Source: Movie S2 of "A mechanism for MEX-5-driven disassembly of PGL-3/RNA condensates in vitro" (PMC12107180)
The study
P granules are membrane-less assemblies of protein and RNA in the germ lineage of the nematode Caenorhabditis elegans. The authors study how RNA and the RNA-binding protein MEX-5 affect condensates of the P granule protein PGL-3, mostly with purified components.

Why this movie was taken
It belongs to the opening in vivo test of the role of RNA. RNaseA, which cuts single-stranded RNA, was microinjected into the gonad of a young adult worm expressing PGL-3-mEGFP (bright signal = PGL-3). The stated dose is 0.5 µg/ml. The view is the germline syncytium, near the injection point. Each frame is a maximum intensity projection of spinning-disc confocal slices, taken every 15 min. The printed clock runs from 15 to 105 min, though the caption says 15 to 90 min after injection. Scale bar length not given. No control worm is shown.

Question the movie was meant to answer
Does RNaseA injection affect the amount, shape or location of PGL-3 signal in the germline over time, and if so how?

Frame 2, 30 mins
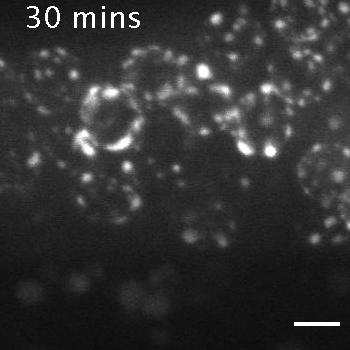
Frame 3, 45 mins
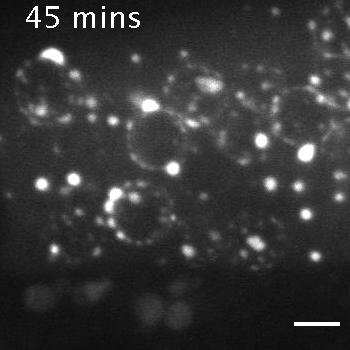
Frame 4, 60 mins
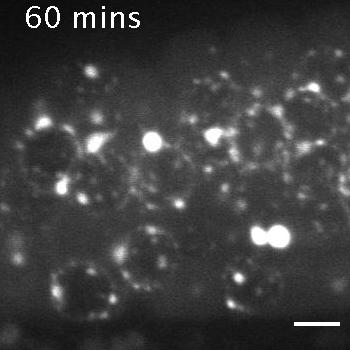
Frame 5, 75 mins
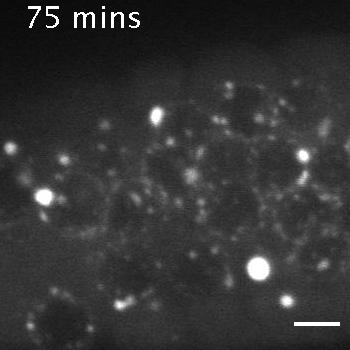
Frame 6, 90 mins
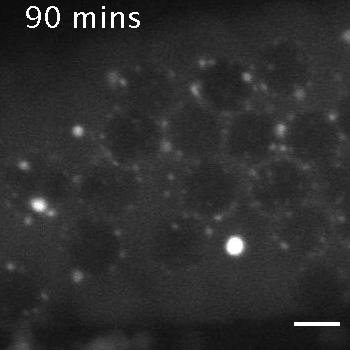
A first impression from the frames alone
PGL-3 first rounds up and coarsens, and only later is lost from condensates. Frames: PGL-3 rings and patches on envelopes (15 min) thin, then give way to round, bright beads (45 min) and to fewer, larger bodies (60 min). From 75 min condensed signal falls steeply, and on the same nuclei from 75 to 105 min. Established: germline P granules normally wet the nuclear envelope over pores, and purified PGL-3 can condense without RNA, so loss of RNA alone need not dissolve it. Inference: envelope attachment may need more intact RNA than condensation does. The late loss then needs a second cause: deeper RNA depletion, RNA fragments or nucleotides competing for PGL-3, a lack of newly made partner proteins once mRNA is cut, or PGL-3 degradation. A dissolver that acted in one step should not pass through a stage of larger condensates.

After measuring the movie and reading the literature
Cutting RNA makes germ granules clump while fading
In one worm whose gonad was injected with an RNA-cutting enzyme, the germ-granule protein PGL-3 gathered into fewer, rounder and larger bodies while the signal around nuclei was already falling, and then almost all of it faded, as the authors' own movie caption says.

P granules in the worm germline normally sit as many small patches on the outside of nuclei. This movie follows the P granule protein PGL-3 in one worm after RNaseA was injected into the gonad. The first reader saw two steps: rounding and coarsening first, loss only later.

The strict order does not hold. The condensed signal per nucleus falls from the first frame on: 114k, 88k, 75k, 66k and 37k at 15 to 75 min, in 8, 6, 7, 7 and 6 nuclei. The coarsening itself is seen. At 45-60 min, in 12 of 14 nuclei one body holds a larger share of the signal than in any of 8 nuclei at 15 min. Over the whole field bodies become rounder and fewer up to 60 min at every threshold tried, although a fixed-threshold area gives a mixed answer. Growth is strongest outside the circled nuclei.

The late fading is more than general dimming. On matched fields 44 of 45 bodies dim between 90 and 120 min, and 38 of 45 dim more than the dilute signal does; 7 do not. The largest body shrinks from 11.4 to 6.7 px in radius between 75 and 105 min.

Not seen: any one granule leaving a nucleus, rounding or fusing. Before 75 min the nuclei cannot be matched, and the gonad moved relative to the gut, so a change of depth may exaggerate the coarsening. There is no second RNase movie and no control movie.

The paper already says this. The Movie S2 legend states that RNA digestion coarsens PGL-3 as disassembly progresses, and that condensates coalesce and disassemble. That concurrent wording fits better than two steps. Fig. 1B gives only a 15 min endpoint, with an RNaseOUT control, at a stated dose 10-30 times higher.

The reader's mechanism is partly supported from elsewhere, not by this movie. Loss of RNA polymerase II releases P granules from nuclei, and detached granules coalesce in eggd-1 mutants. RNA cutting dissolves some bodies and enlarges others in human cells. A second cause for the loss is not required: PGL-3 near physiological levels needs RNA to condense, and its droplets shrink in a graded way with RNaseA. But the dilute signal falls late instead of rising, so degradation or bleaching remains open.

I commit to progressive RNA loss with overlapping coarsening and dissolution, about 60%. Cause and mechanism are inferred. The finding is real in outline, ordinary, and already in the caption.

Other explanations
1. Changed field or depth (rachis bodies, other nuclei). For: failed early registration; gonad moved relative to gut; growth is strongest outside the circled nuclei. Against: dominant bodies also on 12 of 14 circled nuclei at 45-60 min. As main cause of coarsening 15%; as contributor likely. Not excluded.
2. Injection, mounting or imaging stress, or dying tissue. For: no control movie. Against: RNaseOUT control, but only at 15 min, so hour-long stress is untested. 12%.
3. Bleaching or defocus alone for the late loss. For: nuclear, cytoplasmic and outside levels all fall from 90 to 120 min (39 to 28, 52 to 36, 22 to 12 at the 0.5th percentile), and 7 of 45 bodies fall no more than dilute contrast. Against: 38 of 45 fall more. 7%; contributes.
4. PGL-3 degradation, or loss of newly made partners, for the late loss. For: no late rise in dilute signal. Against: bleaching gives the same. Untested, 10%.
5. Re-entrant phase behaviour, RNA falling through a condensation optimum. For: non-monotonic RNA dependence in vitro (Fig. 2A-C). Against: condensed flux per nucleus never rises in vivo. 5%.
Rivals overlap, so the figures need not add to 100.

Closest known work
Nearest is the source, PMC12107180 (opened): the caption states coarsening, coalescence and disassembly. Left as new: only my per-nucleus and per-body counts, from one worm.
PMC12050070 (opened): ama-1 RNAi reduces perinuclear P granules and releases them into the cytoplasm, citing Sheth 2010, Uebel 2020, Chen 2020. Same: transcription/RNA supports attachment. Differs: 30 h RNAi, no coarsen-and-dissolve time course in the passages read.
PMC10520050 (opened): eggd-1 loss disperses perinuclear PGL-1; cytoplasmic granules collide and coalesce in the germline; proposes that attachment prevents coalescence. Differs: protein tether removed, no RNase, no dissolution in the passages read.
PMC9058542 (opened): RNase L dissolves some RNP bodies and makes others rounder or larger; infers RNA limits nuclear speckle assembly. Differs: human cells, other bodies.
PMC2847466 (Sheth 2010): tried, not in the open collection.
PMC8331183, PMC8616582: abstracts only, in search.

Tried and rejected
Following single nuclei over the whole series: registration fails before 75 min. Gut blobs as bleaching reference, 30 to 45 min: they brighten (median 27 to 30, 90th percentile 42 to 52), so depth or focus changed and bleaching cannot be calibrated. Fixed +20 threshold for size merges whole rings at 15 min; replaced by per-peak segmentation, checked at four thresholds. A fusion event at 60-75 min: not resolved. Shape at 120 min: the relative threshold picks up noise (123 peaks). First script stopped on an error after intensity statistics. My first draft called the order 'confirmed'; the per-nucleus flux test went against 'only later' and I narrowed it.

